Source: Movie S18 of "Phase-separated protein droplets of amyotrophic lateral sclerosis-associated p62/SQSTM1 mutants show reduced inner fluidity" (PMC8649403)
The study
P62/SQSTM1 is a protein that gathers into droplets inside cells. The authors take p62 variants with missense mutations in or near the regions that bind LC3 and KEAP1, several of them linked to ALS/FTD, and compare them with wild-type p62 for partner binding, NRF2 activation, autophagic turnover and droplet properties.

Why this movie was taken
It is one of ten photobleaching (FRAP) movies, one for wild-type p62 and one per mutant; this one is the G351A mutant. Huh-1 cells (human liver cancer line) were transfected with GFP-p62 G351A for 24 h. The single grey channel is GFP, so brightness reports the tagged p62. One panel shows a p62-positive droplet close up. A 488 nm laser was used to bleach GFP; the main experiment bleached the central portion of the droplet, but the movie legend does not state the bleached area or the frame at which bleaching occurs. The printed clock runs from 0 to 20 min. Scale bar 1 µm.

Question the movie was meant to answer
After bleaching, does GFP signal return to the bleached area of the droplet, and if so how fast and how completely?

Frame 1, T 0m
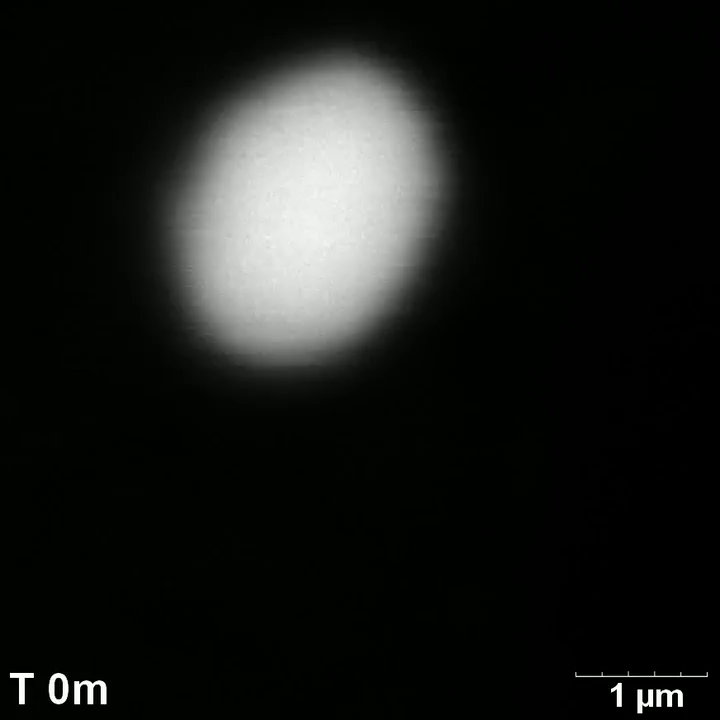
The p62 in this Huh-1 cell has condensed into a single large droplet, about 1.7 by 2.2 µm at half its peak brightness. From other work, p62 chains polymerise through their PB1 domains, and polyubiquitin chains bound by the UBA domains crosslink those polymers into a separate phase. The droplet gathers ubiquitinated cargo. Its LC3-interacting region links it to autophagosome membranes, and the neighbouring KEAP1-interacting region binds KEAP1, sparing NRF2 from degradation. Gly351 lies in that KEAP1-binding motif, and in earlier work G351A lost KEAP1 binding and activated NRF2 less well (PMC5062946). KEAP1 is dimeric and could itself act as a crosslinker, so losing it might change how tightly the droplet's network is held together.

Bleaching will destroy GFP fluorescence without removing the protein. Any return of signal must therefore come from unbleached p62 moving in, either from elsewhere in the droplet or from the cytosol, and its speed reports how mobile p62 is.

At 0 min the droplet appears intact: GFP-p62 fills it, brightest by about a tenth at the centre where a rounded body is thickest, with no dark core, so this looks like the pre-bleach state. The smooth, oval outline fits a cohesive condensate but cannot by itself separate liquid from gel. The surrounding cytosol is nearly black, so p62 is strongly concentrated here, although the display range may hide a dilute pool.

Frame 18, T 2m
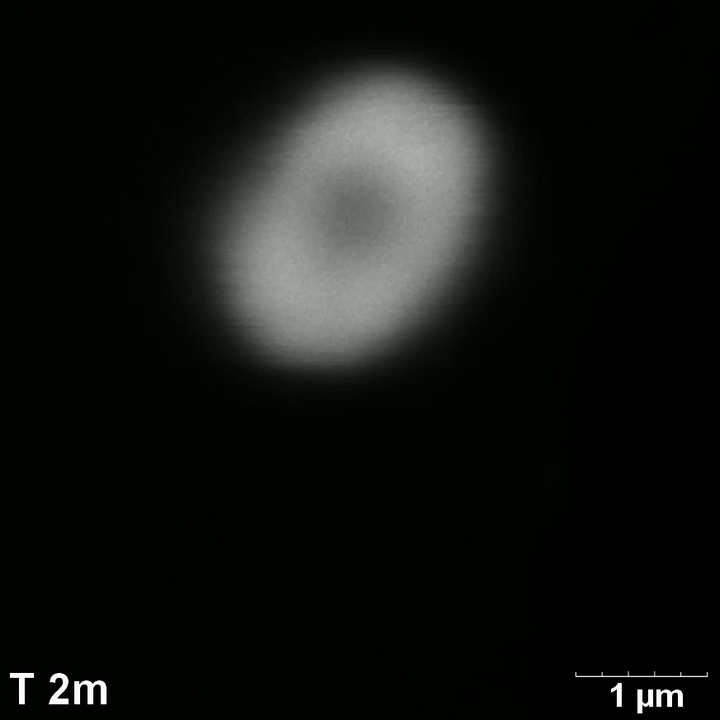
P62 G351A is moving within the droplet, but slowly. The bleach fell between the first image and the next, leaving a dark core roughly 0.7 µm across. The core starts at about a fifth of the surrounding brightness, has lost half its contrast after about 1.8 min, and stands near 70% of the surroundings by 2.7 min, while its edge has grown more diffuse. Free protein would cross this distance in well under a second, so p62 is probably held back by repeated binding, with PB1 polymers and ubiquitin crosslinks having to release before molecules or short filaments can move on.

The hole fills without the droplet collapsing inward, which favours exchange of bleached and unbleached p62. The bright surrounding p62 is the likeliest source, although cytosolic supply is not excluded. This argues against a fully rigid aggregate over this period.

The rim also dimmed at the bleach, by about a fifth overall and more on the flank nearest the hole, and it has not regained its starting brightness. The laser light probably spread past an off-centre target. Full recovery to the original level may therefore be impossible from the droplet's own p62. The droplet also drifts and lengthens slightly, through either movement or deformation.

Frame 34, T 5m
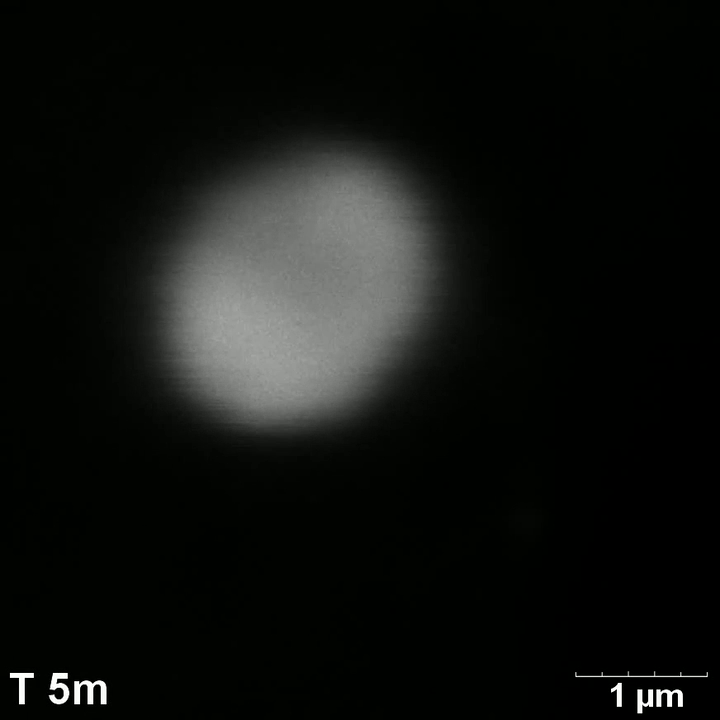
Unbleached p62 G351A keeps mixing into the bleached core, and by 5 min the distinct hole has nearly gone. The core has lost roughly five-sixths of its first contrast, most of it by 4 min, and what remains is a shallow dim band reaching one flank, the side the bleach had also dimmed. Clearing over minutes fits p62 held by bonds that break and re-form, and argues against a large immobile fraction.

The rim dims as the core brightens, which sharing of the droplet's own p62 would do. Sharing alone should conserve the total, however, and the whole section loses about a tenth of its signal near 4 min as its edge softens. Part of the rim's dimming is therefore probably defocus or imaging bleach.

The recovery is also uneven. From about 4 min the flank dims and becomes indistinct just as the core fades, so the droplet has probably tilted or shifted in focus, which could partly mask the hole.

The droplet first lengthens slightly, then shortens from about 1.5 to 1.3 times as long as wide. Surface tension in a viscous liquid would do this, but so would an ovoid turning in the cytoplasm, so the change does not prove fluidity.

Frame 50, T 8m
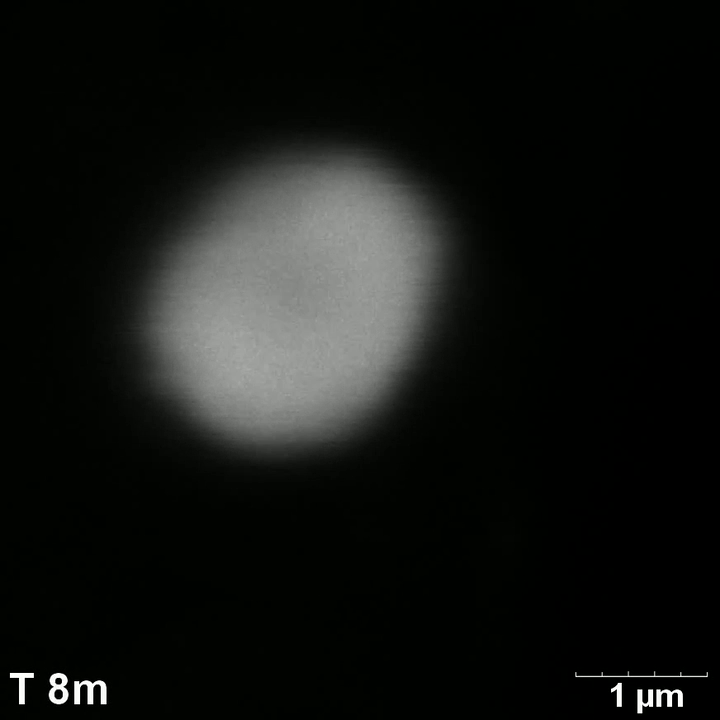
Mixing of p62 G351A has entered its slow tail: the centre stays about level with the rim from 5 to 8 min, so each exchange of bleached for unbleached molecules changes the signal little. A compact dim core becomes easier to see around 6 to 7.5 min as the flank brightens again, then softens to a faint central shadow by 8 min. Its clearer outline supports the earlier suspicion that tilt or defocus partly hid the hole. The remaining shadow could be mixing still under way or a small, more tightly crosslinked fraction.

The rim brightens slightly as the shadow fades, and the whole section gains nearly a fifth in summed signal between 5 and 8 min while its edge sharpens and its outline grows by about a seventh. Sharing p62 around the section cannot add signal, so the focal plane has probably returned to a wider, sharper part of the droplet. Supply from above or below the plane, or from the cytosol, could also contribute.

The droplet's proportions hardly change. It lengthens briefly near 6 min, then returns to about 1.25 times as long as wide, so the enlargement is not a change of shape that would report surface tension.

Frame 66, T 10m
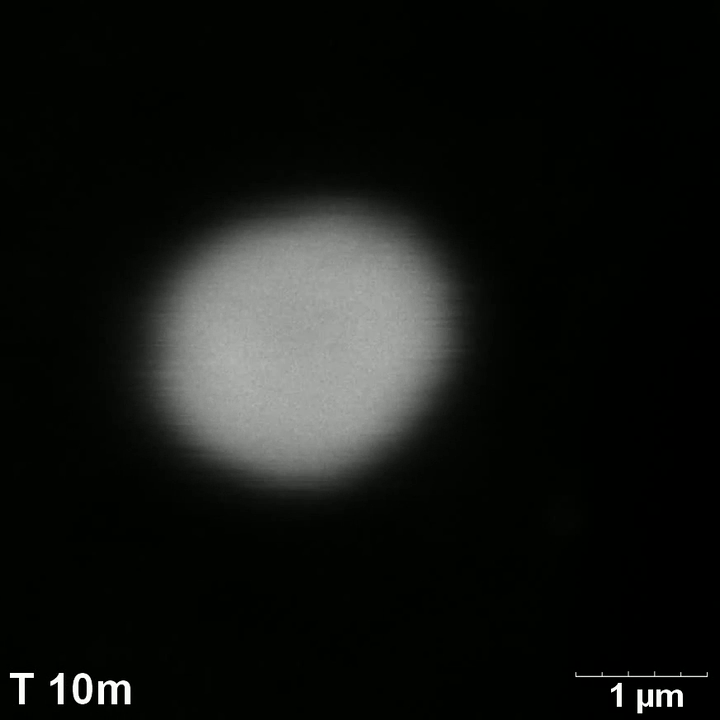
P62 G351A has almost finished filling the dark core. The faint shadow persists through about 9 min, joined to one flank, then becomes barely distinguishable from its surroundings by 10 min. Its continued fading favours slow mixing over a permanently crosslinked core, although a small immobile fraction spread through the droplet, or hidden by tilt, would not show.

The droplet as a whole dims and blurs near 9 min, then becomes brighter after 10 min than at 8 min, rim included. Mixing within this plane cannot brighten core and rim together. The blur points to the droplet moving through the focal plane, so refocusing explains the dip and much of the return. The droplet already exceeds its 8 min brightness before its edge becomes any sharper, however, so p62 arriving from out of plane or from the cytosol may add a little. Core-to-rim contrast is therefore the safer measure of recovery here.

The droplet passes through a blunt, uneven outline before becoming rounder, from about 1.25 to 1.15 times as long as wide. Turning, surrounding forces and viscous relaxation could each contribute, so this still does not settle its fluidity.

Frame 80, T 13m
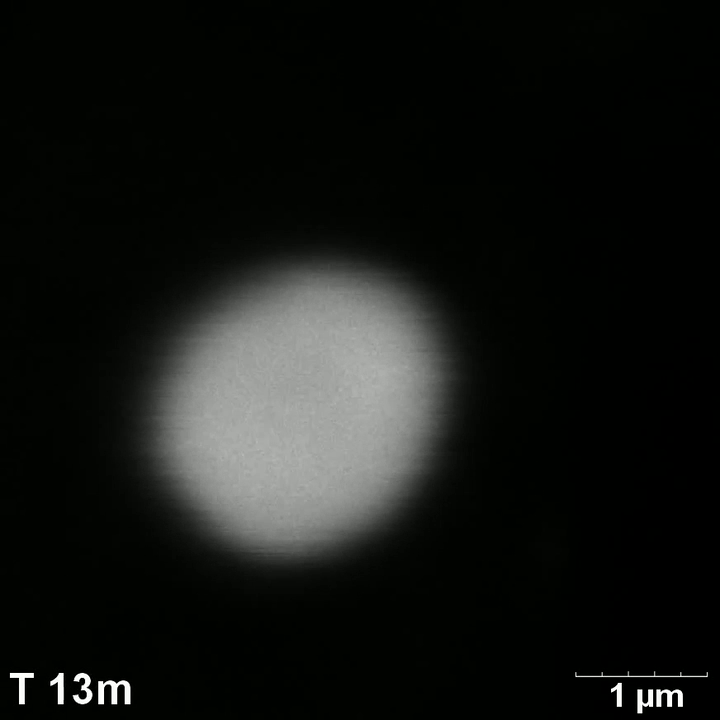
The p62 G351A droplet changes little inside: its interior stays almost even from 10 to 13 min, with at most a trace of shadow near the middle that barely exceeds the grain of the image. Exchange between bleached and unbleached molecules probably continues. The centre is now only about 2% brighter than the rim, whereas before bleaching it was about a tenth brighter, so this even look may still fall slightly short of the starting profile. A small slow fraction could account for that and for any lasting trace.

The droplet's overall brightness and sharpness hold steady at the level reached after 10 min. A strong continuing supply of p62 from the cytosol should have kept raising it, unless imaging bleach offset the gain.

The droplet first drifts slightly one way, then reverses and travels about 0.7 µm by 13 min, mostly after 12 min. It moves as one cohesive body, while a faint neighbouring p62 speck shifts only about 0.1 µm after 12 min. Local movement of the cytoplasm is therefore likelier than stage drift. Its outline turns briefly blunt, then smoothly oval, without shedding or splitting.

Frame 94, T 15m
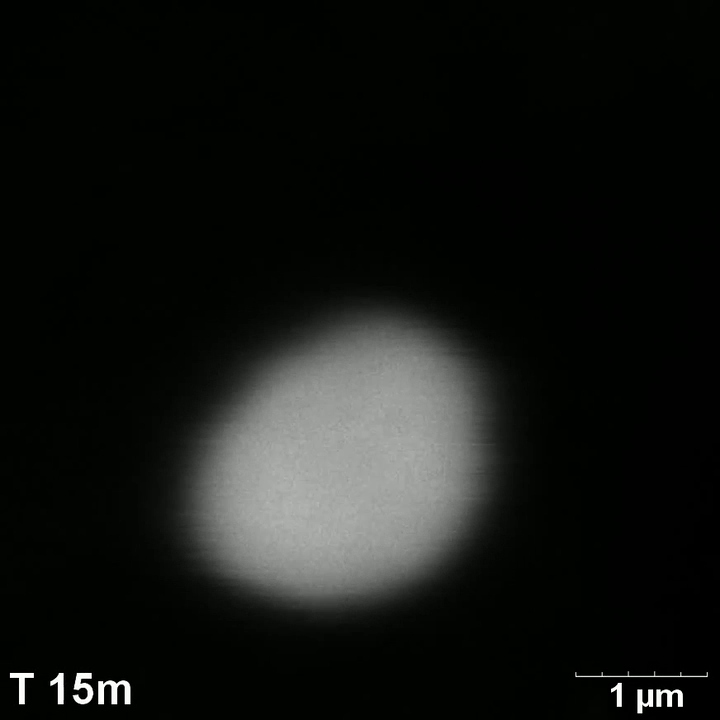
P62 G351A shows no localised dark core: the faint central trace still visible just after 13 min cannot be told from grain by 15 min. The centre also edges up relative to the rim, by about 2%, as a slow tail of mixing would do, although tilt could shift it as much. That weakens the case for a lasting, localised crosslinked core, although bleached molecules held immobile but spread evenly would not show. The whole droplet dims slightly near 14 min and again near 15 min, recovering each time within about half a minute, core and rim together. Its edge softens with each dip, so a focus change is likelier than p62 leaving and returning.

The outline changes more than the interior. The droplet broadens, then becomes egg-shaped, with one flattened flank and a narrower end, as it shifts about 0.5 µm, mostly in the last minute. Surface tension alone would round it, so neighbouring organelles or cytoskeleton may be pressing on it, or an uneven body may be turning. If it is deforming, the droplet is soft enough to yield to cellular forces, but this single plane cannot establish that. It stays in one piece throughout.

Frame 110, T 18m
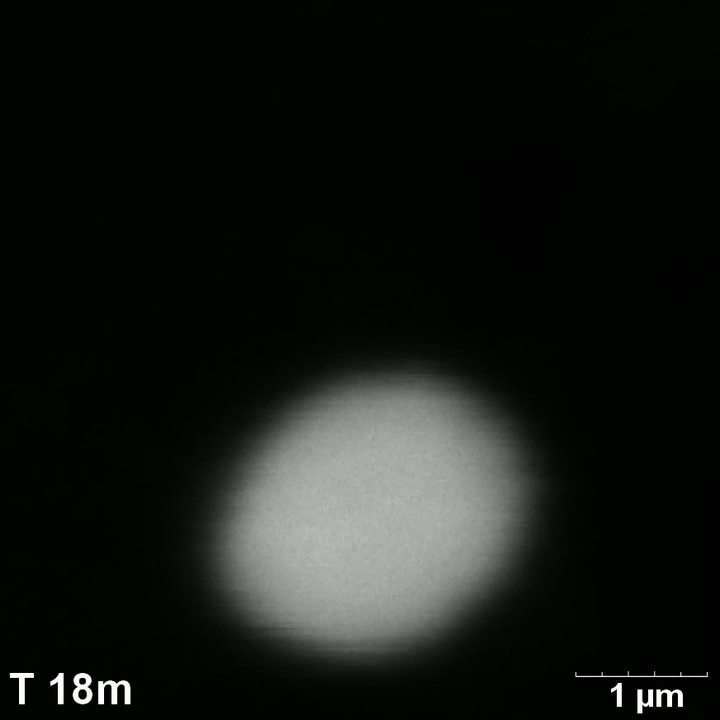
P62 G351A stays without a dark core between 15 and 18 min, even as the outline turns and shifts. A sizeable bleached core fixed in place should probably have come back into view as the droplet presented different profiles, so its continued absence supports real mixing over concealment by tilt. Core and rim brighten together by about 5% from about 16 to 17 min, then hold for most of a minute before slipping slightly. At 17 min the droplet is brighter than at 15 min although its edge is no sharper, so focus alone does not readily explain the gain. A plane through a thicker part of the droplet or slow uptake of cytosolic p62 could.

The droplet becomes a blunt, rounded triangle by 16 min, rounds up, shows a brief corner near 17 min, and returns to a smooth oval. Corners that form and smooth out within about a minute would suit a soft condensate pushed by its surroundings and relaxing. However, turning of an uneven body, or motion during the line-by-line scan, could also reshape the outline. The intact droplet ends roughly 0.4 µm from where it began this interval, most of the shift coming in the last minute, probably carried by cell or cytoplasmic movement.

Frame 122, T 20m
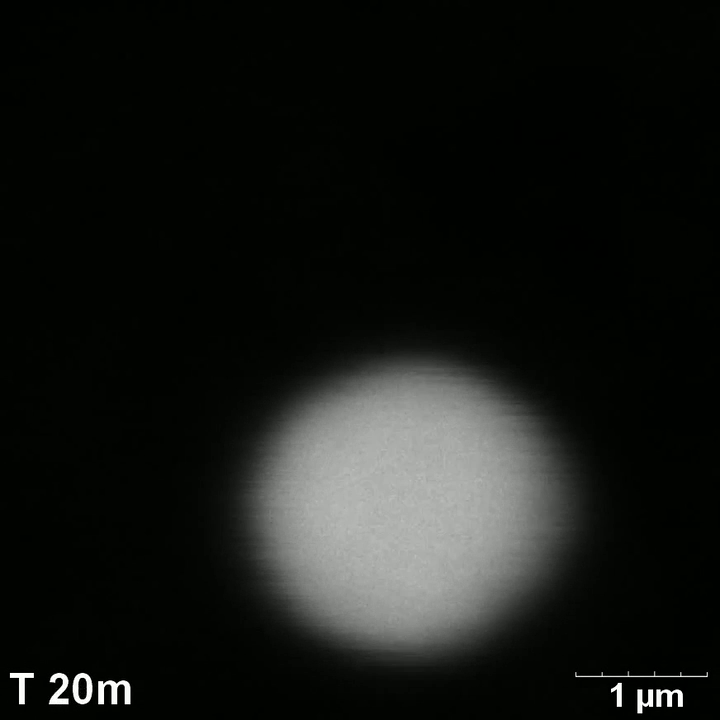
P62 G351A ends the movie with no dark core: none reappears between 18 and 20 min, and the droplet's overall brightness holds nearly steady. Taken together, the bleached core lost half its contrast in about 1.8 min and roughly five-sixths by 4 to 5 min, and could no longer be told from its surroundings by 10 to 15 min. The centre kept creeping up relative to the rim and ends about 6% brighter than it, against about 11% before bleaching. That suggests most p62 can exchange within the droplet, slowed by bonds that break and re-form, with a slow tail. Even mixing is not full recovery of the original signal: the droplet ends at a little over three-quarters of its starting brightness, because bleaching also cost the rim fluorescence. This movie alone cannot show whether G351A mixes faster or slower than wild type.

The tilted oval becomes blunt and uneven soon after 18 min, then nearly round through 19 to 20 min, while its centre shifts back and forth by about 0.3 µm. Viscous relaxation after a push from surrounding structures could round it, but so could turning. The smooth, unbroken body fits a cohesive condensate, while the internal mixing remains the stronger evidence for mobility.

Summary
P62 G351A forms a cohesive droplet in this Huh-1 cell. From other work, PB1-linked p62 filaments crosslinked by ubiquitin chains hold such condensates together, while LC3 and KEAP1 bind short motifs in p62. Gly351 lies in the KEAP1-binding motif, and G351A lost KEAP1 binding in earlier work (PMC5062946); the movie does not test this.

GFP-p62 fills the droplet at 0 min, slightly brighter at its centre. Bleaching before the next image leaves a dark core about 0.7 µm wide and also dims the rim. Unbleached p62 then mixes inward: the core climbs from a fifth of rim brightness to nearly two-thirds at 2 min and is a shallow dim band at 5 min. A compact shadow shows more clearly near 6 to 7.5 min, probably after tilt or defocus had partly hidden it, and is barely visible by 10 min. No dark core can be seen from about 15 to 20 min. Minutes-long mixing fits p62 held by bonds that repeatedly break and re-form. Meanwhile the droplet ends about 2.3 µm from where it began, changing outline without splitting.

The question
Largely answered for this droplet. Signal does return to the bleached core. Half of the first core-to-rim contrast is gone by about 1.8 min and roughly five-sixths by 4 to 5 min, and the dark core cannot be seen by 10 to 15 min. The 0, 2, 5 and 10 min frames show this, and the 15 and 20 min frames show that it lasts. Most p62 G351A therefore appears mobile within the droplet.

Completeness is less certain. The centre ends about 6% brighter than the rim, against 11% before bleaching, so a slow tail or small immobile fraction may remain. At 20 min the droplet has a little over three-quarters of its starting brightness, as expected if bleaching destroyed a share of its GFP. Focus changes, uncorrected imaging bleach and a single droplet prevent a firm rate or mobile fraction. In the companion wild-type movie, a similar hole loses half its contrast in about 0.8 min and the centre-to-rim profile returns to its starting value by about 14 min. This G351A droplet thus mixes roughly twice as slowly, though that compares one droplet with one. It agrees with the reported loss of inner fluidity in p62 mutant droplets (PMC11864674).

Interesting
1. The whole droplet, rim included, is about a fifth brighter at 20 min than at 5 min, and brighter at 17 min than at 2 min although its edge is about equally sharp. Focus therefore explains the dips better than it explains the rise. Cytosolic p62 may be joining slowly, but a thicker section, or unbleached p62 from above and below the plane, could also explain it. Confidence is low to moderate. Bleaching an entire droplet and collecting z-stacks would separate these.

2. The droplet alternates between oval, egg-shaped and blunt outlines, yet overall it goes from about 1.5 times as long as wide at 3 min to nearly round at 20 min. It may be a soft body pressed by organelles or cytoskeleton and slowly relaxing, or an uneven body turning. The changes are clear, their cause is not. Fast 3D imaging with actin, microtubule and membrane markers, with and without cytoskeletal drugs, would test this.

3. At 5 min the remaining dim region reaches one flank instead of lying as a central disc. That flank was already dimmed at the bleach, evened out by 3 min, then dimmed again as the droplet lost focus. An off-centre bleach with later tilt is therefore the likeliest reason, and locally slower p62, from uneven cargo or crosslinks, is less likely. Repeated bleaching at different sites, with ubiquitin and KEAP1 labelled, would show whether mobility varies within one droplet.

